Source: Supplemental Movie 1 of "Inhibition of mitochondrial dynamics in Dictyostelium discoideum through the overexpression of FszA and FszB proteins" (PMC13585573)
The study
The authors film mitochondria in live amoebae of the wild-type strain AX4 and of strains overexpressing GFP-tagged FszA or FszB, two FtsZ-family GTPases. They score mitochondrial fission (one splitting into two), fusion (two merging into one), shape and velocity.

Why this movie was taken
It is the control example, an untransformed AX4 cell with no GFP construct, showing how events were scored. Red is MitoTracker CMXRos, which labels mitochondria and depends on their membrane potential. Single red panel; live confocal imaging in 2-D (one plane, wide 4.6 AU pinhole), so objects can leave focus. The methods give one time point every 0.1296 s, 2-min recordings, and denoising and deconvolution before analysis. The movie plays at actual speed; the file has many repeated frames. Arrows drawn by the authors may appear over events they scored. No clock or scale bar is visible in the frames seen.

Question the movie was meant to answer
How do mitochondria in a wild-type cell behave over time, and can individual splitting or merging events be recognised?

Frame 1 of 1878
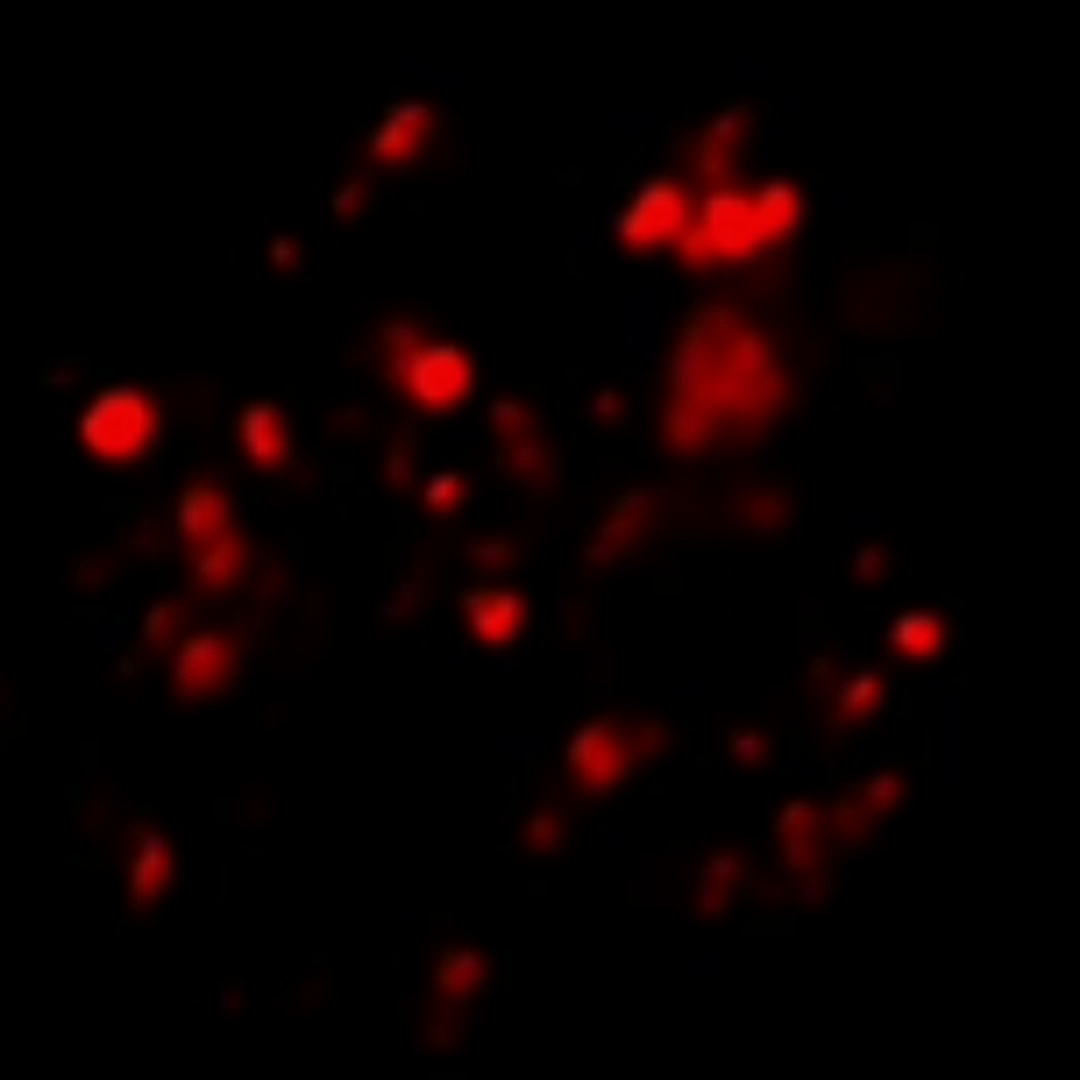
This Dictyostelium amoeba keeps its mitochondria largely as separate bodies rather than one branching network: compact spheres and short rods lie scattered through the cytoplasm, which is itself unlabelled, so the plasma membrane and nucleus cannot be placed. Each mitochondrion respires and pumps protons across its inner membrane, and the resulting potential draws in MitoTracker CMXRos. From other work, Dictyostelium mitochondria are normally numerous, separate and roughly spherical, and divide and fuse about equally often, near one event of each kind per minute in an imaged plane (PMC3492061); they need microtubules for normal speed, division and fusion (PMC4801864). Unlike animals and yeast, this amoeba retains FtsZ-family proteins, FszA and FszB, inherited from the bacterial ancestor of mitochondria. This untransformed AX4 cell has only its native levels of both, so it sets the baseline for splitting, merging and movement.

At this moment the population is in its usual divided state but uneven. Several bright, rounded mitochondria sit among dimmer ones, which may have a lower potential or simply lie out of the focal plane. Some form touching pairs or short chains, and a tight bright group lies beside a broad, hazy mass, probably crowded mitochondria out of focus, though a stained degradative compartment is possible. A two-lobed pair could be dividing, fusing or merely in contact; one frame cannot tell. A convincing event will require continuity before and separation after, or the reverse.

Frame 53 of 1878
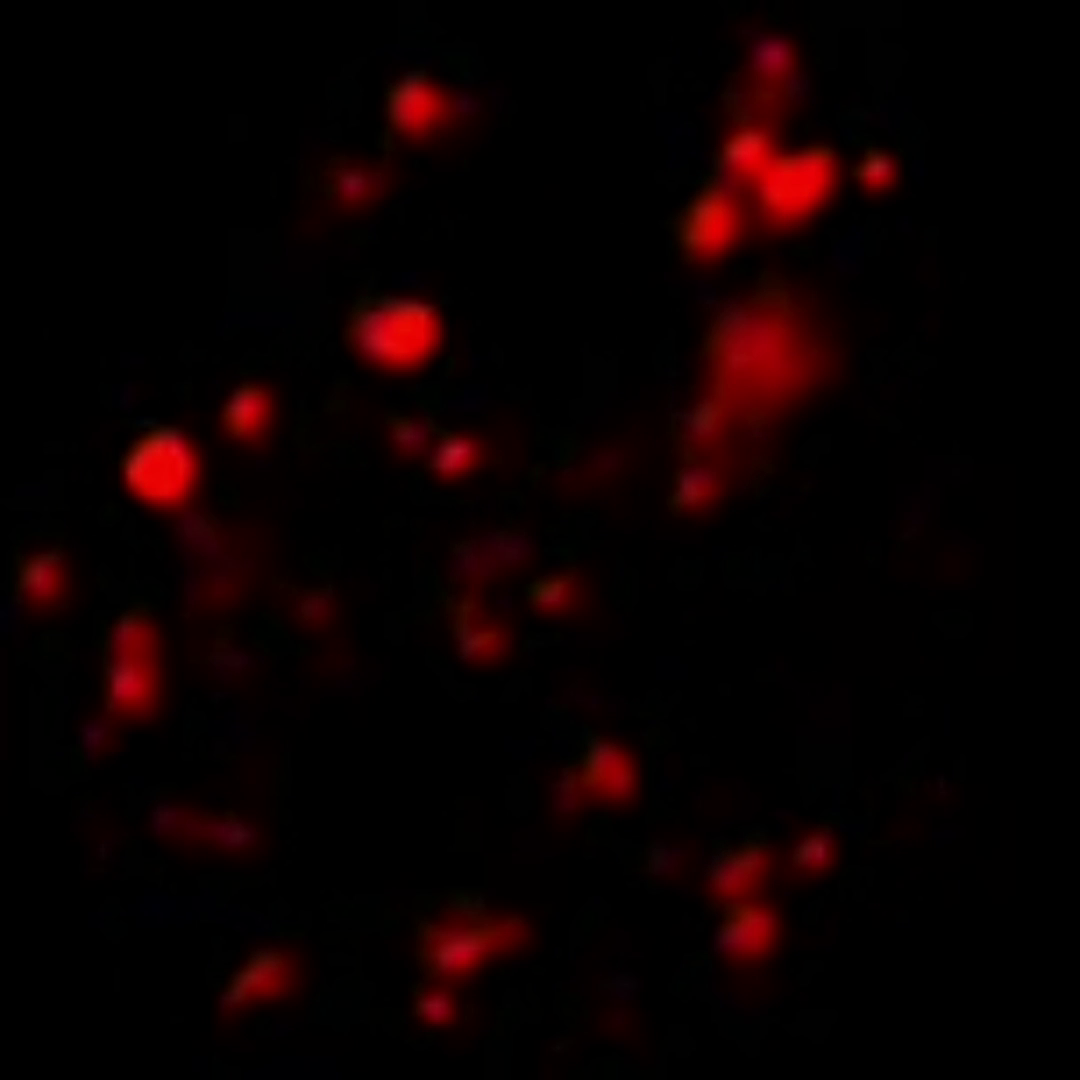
The mitochondria are mobile and deformable from moment to moment, while the population stays mostly separate bodies. Neighbours move in different directions, so cell drift alone cannot explain it; motor-driven transport along microtubules is probable, with cytoplasmic flow also contributing. The large bright sphere shifts only slightly and stays round, whereas the rounded mitochondrion below it becomes a curved rod, then a two-lobed body. It may be stretching, or be a rod tumbling into the plane.

The best splitting candidate is in the bright group: a mitochondrion extends a small bud, which then lies apart as a separate sphere. That meets continuity before and separation after, though a neighbour sliding out from contact would look the same. Lower in the cell, a thin beaded strand briefly joined two mitochondria and is now gone, by breakage, retraction or loss of focus. The sphere with a dim partner has become one oval, which could be overlap rather than fusion. Several mitochondria faded, more likely leaving the focal plane than depolarising.

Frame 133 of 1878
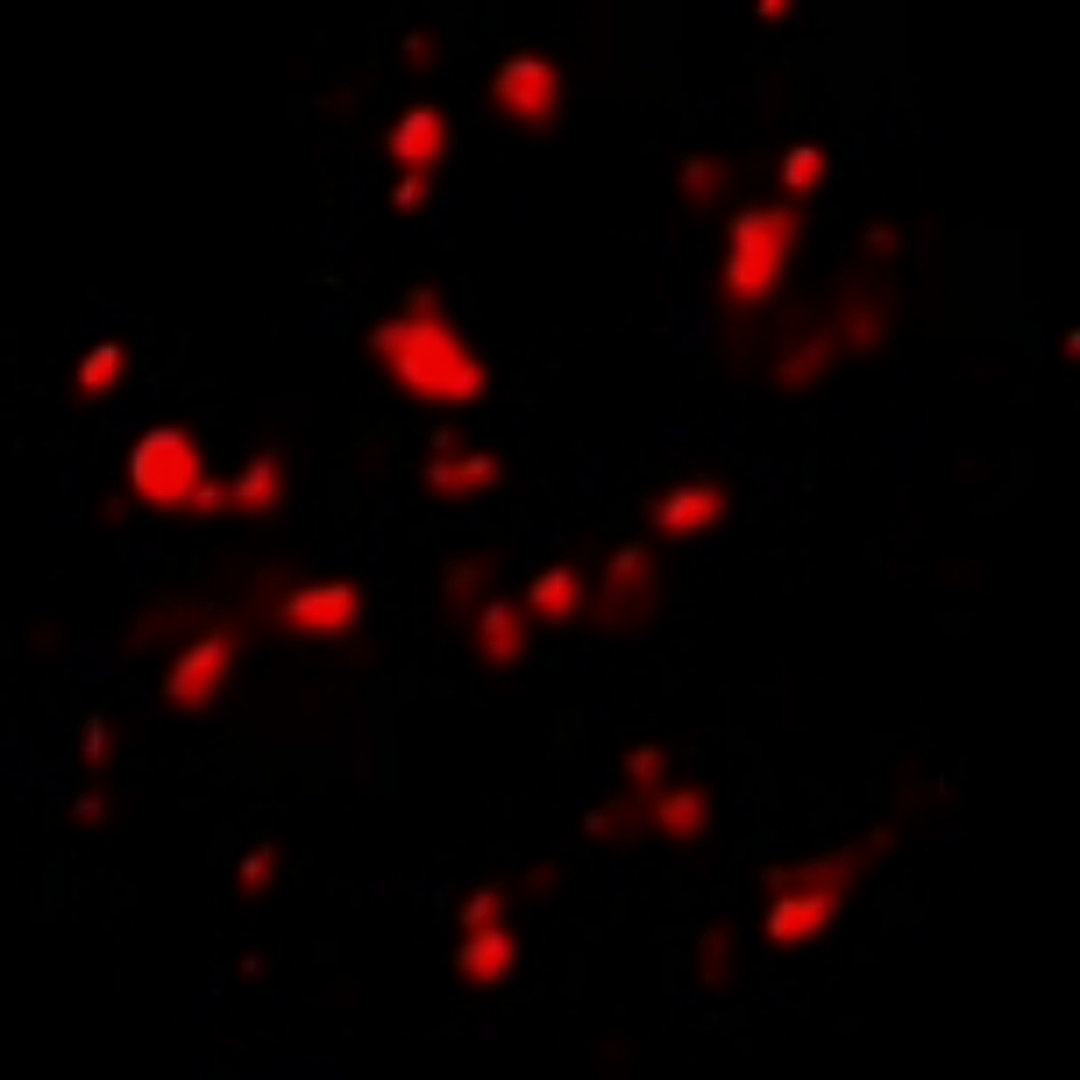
The crowded mitochondria are dispersing, and transport is the clearest process here. The hazy mass fades and breaks up into dim fragments, while a mitochondrion at its lower edge sharpens and travels steadily toward the cell's middle as a compact rod. That favours crowded, defocused mitochondria for at least part of the mass. The sustained, directed path suggests motor-driven travel along a microtubule, though cytoplasmic flow remains possible.

The two-lobed mitochondrion at the cell's left now gives the best splitting candidate. Within about half a second its upper lobe narrows and draws away toward the large sphere, leaving one compact body behind. The departing lobe persists briefly as a dim streak and is then lost, probably from focus, so division fits, but so does a touching neighbour sliding off. The bright group also loosens into separate spheres, then a rod; its small budded sphere fades and could not be followed, so that earlier candidate is weaker.

The oval mitochondrion's dim partner reappears, so the earlier merger was probably overlap; the pair now forms a broad, angular body, a fusion candidate only if it persists. The large sphere briefly becomes teardrop-shaped against a neighbour, then rounds up again, consistent with transient contact.

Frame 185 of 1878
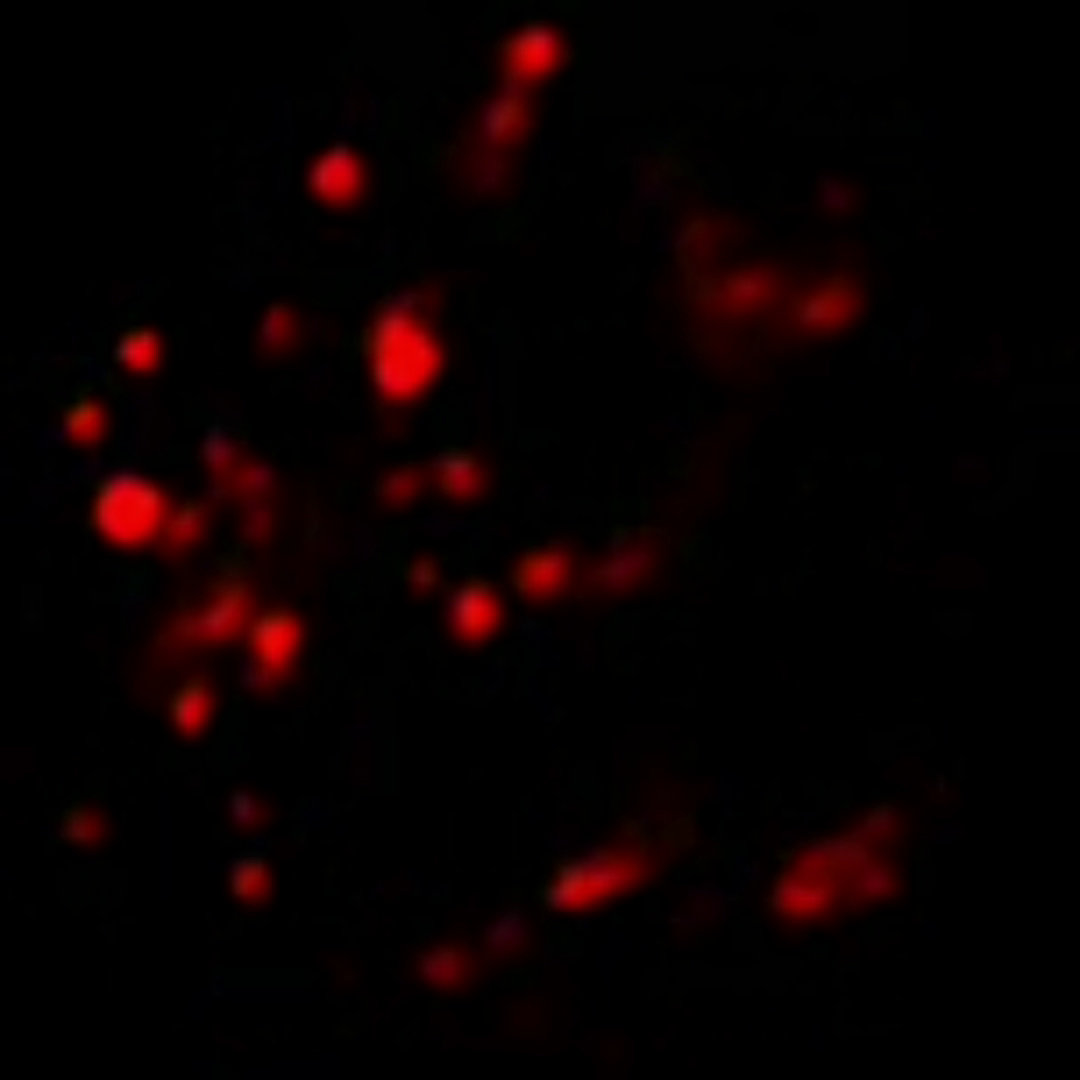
A mitochondrion at the cell's left side now gives the most convincing division so far. Its short rod lengthens, develops two lobes with a waist, shortens briefly, then resolves into two small spheres that move clearly apart, all in under two seconds. Continuity, constriction and separation in sequence fit fission better than a chance overlap. However, the rod's total MitoTracker signal rose by roughly 60% while it lengthened, so part of it, or a second mitochondrion behind it, came into focus, and two touching mitochondria sliding apart cannot be fully excluded. Division probably involves a contractile or scission machinery at the waist, but nothing here labels it. The dimmer rod below the bright oval beads and separates into two in a similar way, a second candidate.

The travelling rod near the cell's middle stretches into a thin, faint strand, probably drawn out by transport along a microtubule, though defocus contributes to its fading. The angular body rounds into one compact oval, but a dim cap persists, so fusion remains unproven. The large sphere bulges toward its small neighbour and rounds up again, another transient contact.

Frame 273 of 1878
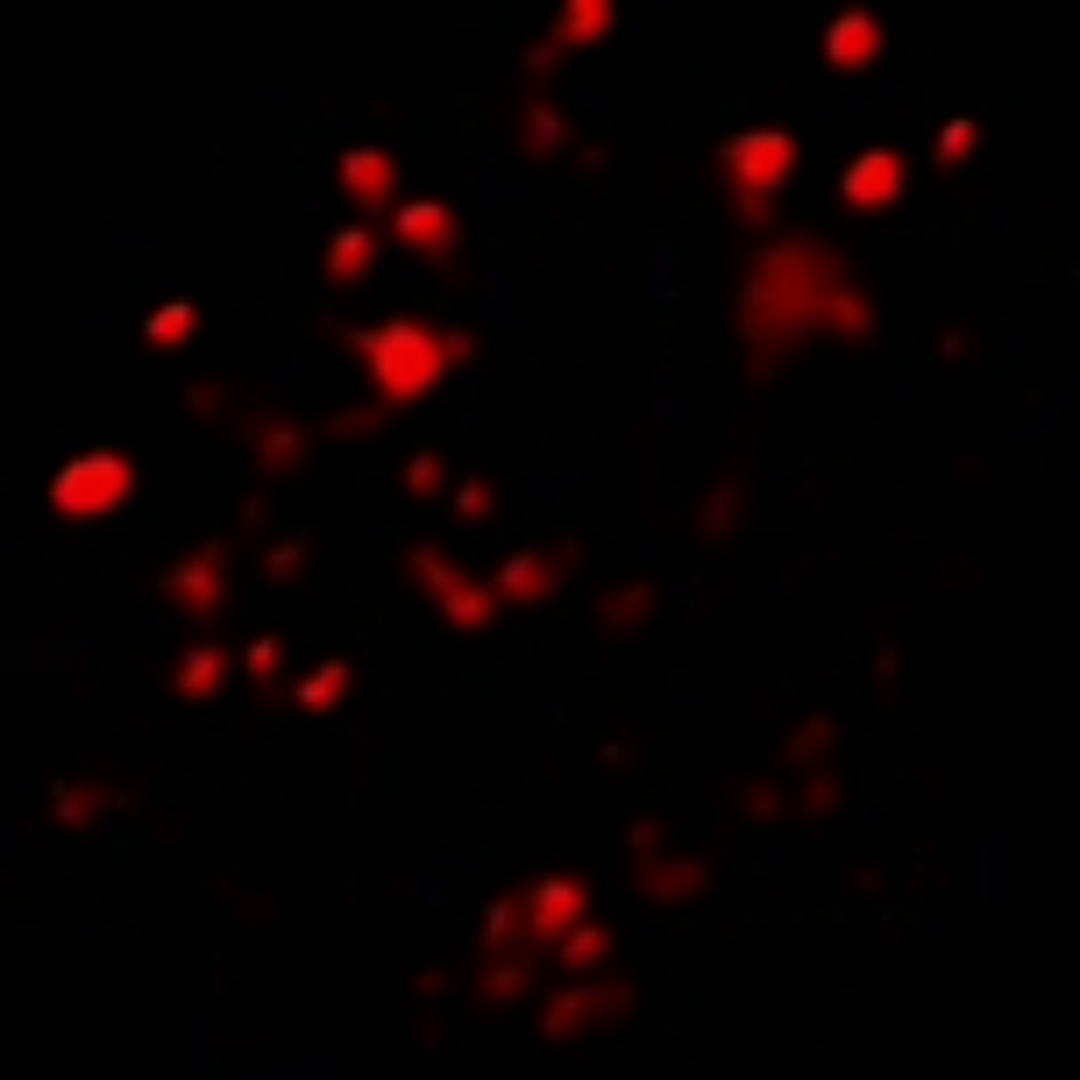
Fusion now has its best candidate. One small daughter of the earlier left-side division meets the large sphere, forms a two-lobed body with it, then a single compact oval. The oval fades out, and a bright single body sharpens nearby and becomes oval. That is probably the fused mitochondrion returning to focus, but the gap leaves its identity unproven, and one lobe may have slid behind the other.

Near the cell's middle, a sphere and its dim neighbour become one continuous rod, joined in a V to a third mitochondrion that later separates. The third's link looks like transient contact; the rod is another fusion candidate. Lower down, a hollow loop appears briefly and gives way to separate bodies, either a curled mitochondrion or several touching in a ring.

The bright oval's dim cap drifts off as separate spots, arguing against that fusion. The hazy mass rounds up again, so its dispersal was called too early.

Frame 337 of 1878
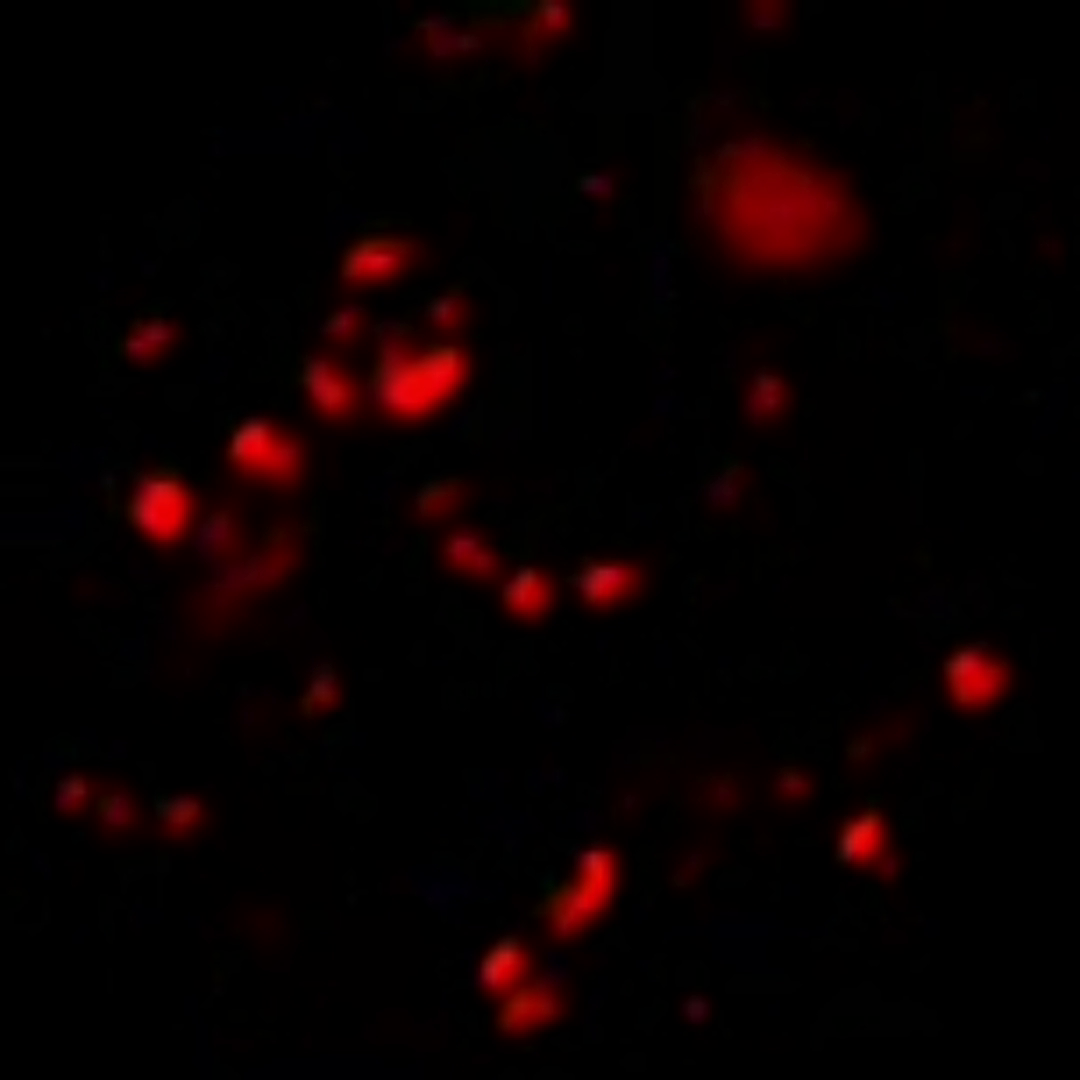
The mitochondria move in a stop-and-go way, which favours motor-driven transport over steady flow. The oval at the cell's left edge stays nearly in place while rounding up, then shifts abruptly inward beside a neighbour. It stays single, compatible with the proposed fusion, but its identity remains unproven.

The mid-cell rod breaks into separate bodies, weakening that fusion candidate: it was probably end-to-end contact, or a merger soon undone. A new candidate lies at lower left, where two small mitochondria become linked, align as one strand and condense into a single body. That body persists but later dims, and a faint spot nearby could be the partner leaving.

The large central mitochondrion stretches from a sphere with side projections into a thick rod without dividing. Near the hazy mass, two sharp spheres disappear as it broadens and brightens, consistent with mitochondria joining an out-of-focus crowd, though a stained compartment remains possible. Others sharpen on the right, probably entering the focal plane.

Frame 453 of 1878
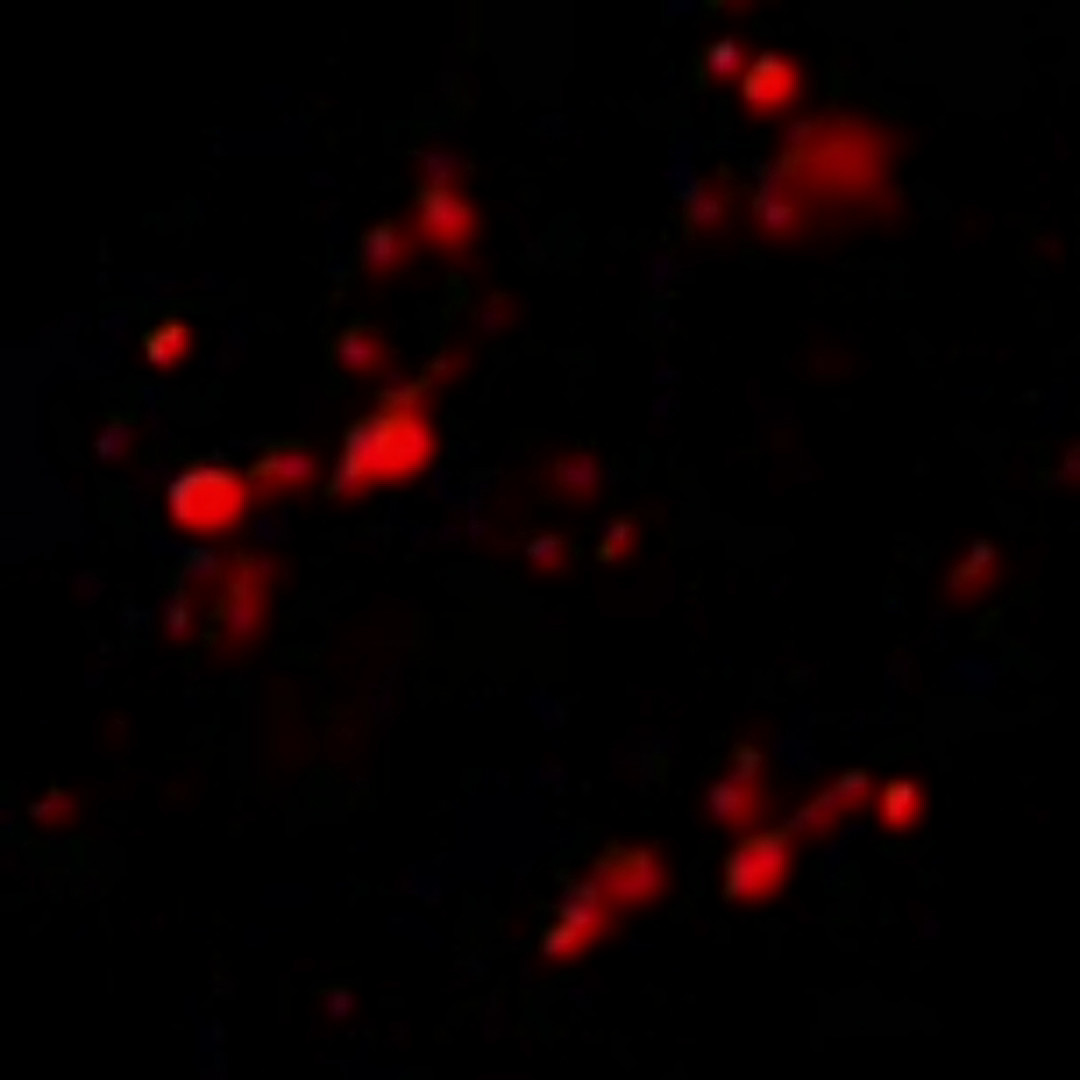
Stretching and recoil dominate this interval, so shape changes here are largely reversible and need not mean division. The large central mitochondrion shortens from a rod into a sphere while drawing out a thin upper stalk as its body moves the other way, then becomes an oval tapered at both ends. Motors pulling its membrane along a microtubule, or a tether holding one end, could do this; an overlapping thin neighbour remains possible. The sphere at the cell's right thins into a curved, beaded strand, then shortens into a dim rod without clear division.

At lower right, a body and a small sphere stay linked by a strand as they travel, suggesting real continuity or shared transport. The link now looks broken near the body, a fission candidate. Nearby, a pair and another mitochondrion align as a beaded strand, but part fades before a two-lobed body appears, so fusion is unproven. The left oval loses traceable identity among dimming and brightening neighbours.

